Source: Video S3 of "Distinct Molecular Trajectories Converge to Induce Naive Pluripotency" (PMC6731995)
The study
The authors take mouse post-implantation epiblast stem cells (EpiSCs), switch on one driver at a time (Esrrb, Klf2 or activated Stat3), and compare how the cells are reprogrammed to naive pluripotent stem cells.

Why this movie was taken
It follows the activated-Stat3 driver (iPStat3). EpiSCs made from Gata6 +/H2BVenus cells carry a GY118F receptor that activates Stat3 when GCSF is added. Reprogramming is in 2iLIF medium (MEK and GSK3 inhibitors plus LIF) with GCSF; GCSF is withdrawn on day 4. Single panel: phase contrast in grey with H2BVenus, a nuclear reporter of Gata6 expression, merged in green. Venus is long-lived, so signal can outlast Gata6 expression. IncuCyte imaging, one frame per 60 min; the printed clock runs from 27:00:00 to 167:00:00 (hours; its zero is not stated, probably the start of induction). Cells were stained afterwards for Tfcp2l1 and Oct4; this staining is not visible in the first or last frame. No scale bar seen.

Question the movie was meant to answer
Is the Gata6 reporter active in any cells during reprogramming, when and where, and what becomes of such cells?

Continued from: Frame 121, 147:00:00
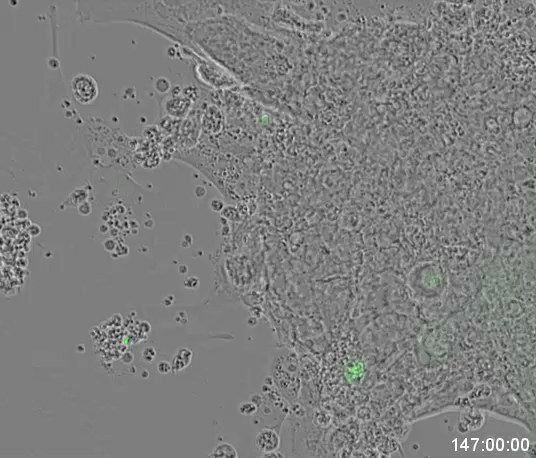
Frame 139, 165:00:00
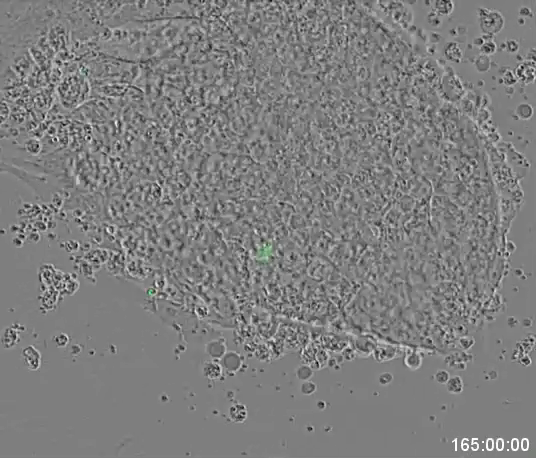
The population pulls itself together into one large, rounded Gata6-low colony. A granular lobe still tapers away beneath the positive group at 151–152 h; at 153 h it is gone, and a taut phase-bright border with granular, rounded cells hanging outside it takes its place and lasts through 165 h. Loosely attached cells were probably shed or drawn in within that hour, though a disturbance of the plate cannot be excluded. The smooth outline suggests strong cohesion and cortical tension, with dying or poorly adherent cells excluded. This fits naive-like compaction better than the earlier ragged sheet. In the study's companion iKlf2 movie, a broad colony with a similar taut edge carries the late reporter, presumably Rex1. Here Tfcp2l1 and Oct4 staining is needed to establish identity.

Of the rounded structures inside the sheet, at least one keeps faint reporter to 151–152 h; neither is clearly recognisable by 153–154 h, so they were not stable Gata6-positive cysts. The small positive group persists but dims by 159 h without expanding. It now lies within intact tissue, making the dying-cell explanation I offered at 147 h less likely, although trapped debris remains possible. Its Gata6 transcription has probably fallen, with stable Venus lingering; thickening tissue or focus could also weaken signal. A pinpoint at the granular margin is probably dead material.

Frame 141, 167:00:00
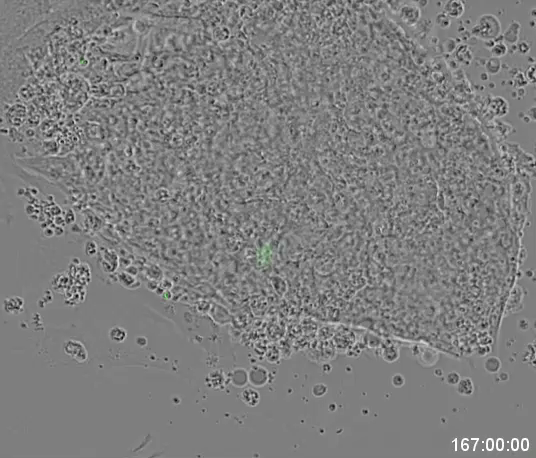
The Gata6-low colony holds together to the end of the recording and tightens its edge rather than changing state. Along the lower flank near the positive group, the margin becomes smoother as elongated cells line up under it and granular bodies are left outside. On the opposite flank, two taut borders meet in a sharp corner. These edges suggest contractile cables between adhesion points. Shape does not settle identity: this could be a dense, spread epithelial colony, but in the companion iKlf2 movie a colony carrying the late, presumably Rex1, reporter is also broad and sharp-cornered.

The small Gata6-positive group persists with little change in brightness, which two hours of stable Venus would predict whether or not Gata6 is still transcribed. Relative to the margin and settled debris, it shifts slightly toward the nearby edge, probably carried by tissue flow. Pinpoints in granular material are probably dead cells.

Overall, Gata6 reporter activity was extensive but mostly transient here. Fading cells may have joined this colony, died or left view; only lineage tracking with Tfcp2l1 and Oct4 staining could show whether they became naive.

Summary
EpiSCs are primed cells that need FGF/ERK and Activin input. In 2iLIF with GCSF, MEK inhibition removes ERK signalling while GSK3 inhibition and strongly activated Stat3 are expected to induce naive factors such as Tfcp2l1. At 27 h the population was a flat sheet plus scattered spindle-shaped cells, with Gata6 reporter almost silent. Some scattered cells joined the sheet; from about 36 h many others rounded, fragmented or disappeared, probably because they could not survive the new signals. Reporter appeared inside the sheet at 44–45 h and spread to most of its interior by 62 h, too fast for division alone, so new cells probably switched Gata6 on. Total signal then more than doubled to a plateau at about 82–88 h, in a cohesive mass that repeatedly rounded, lobed and loosened. It slipped slowly from about 88 h, fell steeply from 101 h to about half the plateau by 105 h, and after 108 h faded to small patches by 119–124 h as the mass flattened. Dense, mostly Gata6-low tissue then expanded into a smooth-edged colony, with one small positive group remaining at 167 h.

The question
The movie answers this partly. It clearly shows Gata6 reporter activity during iPStat3 reprogramming: absent or background-level at 27 h, detectable from 44 h, extensive from 62 h, highest at about 82–88 h, halved by 105–107 h and reduced to faint patches by 124 h. Activity was concentrated inside the surviving sheet, with weaker, mostly temporary signal in a separate patch (46–61 h) and a few small foci. Because Venus matures slowly and lasts, transcription probably began earlier and ended before the signal did; Venus also outlasts GATA6 protein in blastocysts (PMC4619391). The fate of positive cells is unresolved. The Gata6-low colony at 167 h may contain their descendants, but death, movement out of view or overgrowth by Gata6-low cells remain possible. Naive identity needs the Tfcp2l1 and Oct4 staining, matched to tracked cells.

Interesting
1. Gata6 activation filled one neighbouring domain of the sheet (45–62 h), while a detached patch that began at nearly the same time (46 h) lost its signal. Crowding or local signals such as Nodal might sustain it; a Wnt relay is less likely, since GSK3 inhibition already activates β-catenin everywhere. Confidence in the pattern is moderate; the mechanism is a guess. Test with single-nucleus tracking, sparse versus dense plating, and pathway inhibitors.

2. The positive mass showed smooth, phase-bright borders at several times (for example 75, 84 and 105 h) and kept apart from reporter-low neighbours. Differential adhesion or cortical tension could sort these cells. Confidence is moderate, because some disappearances of the border (76 h) coincide with softer focus. Test with E-cadherin and phospho-myosin imaging, z-stacks and low-dose blebbistatin.

3. Reporter began to slip at about 88–94 h, before GCSF withdrawal would fall if the clock starts at induction (96 h), and dropped steeply only from 101 h. Cells may thus leave the Gata6 state on their own, with withdrawal hastening it. The iKlf2 companion movie shows a parallel: its early reporter, presumably T, fades in a compact mass as the late one, presumably Rex1, appears there. Gata6 here may likewise mark a transient stage, but ERK inhibition disfavours Gata6-positive cells in blastocysts (PMC5612930), so what sustains it is open. Confidence is low, as timing is only a correlation. Test by varying withdrawal time, using a destabilised reporter and staining for Sox17, Nanog and Tfcp2l1, including in the group that stayed positive.

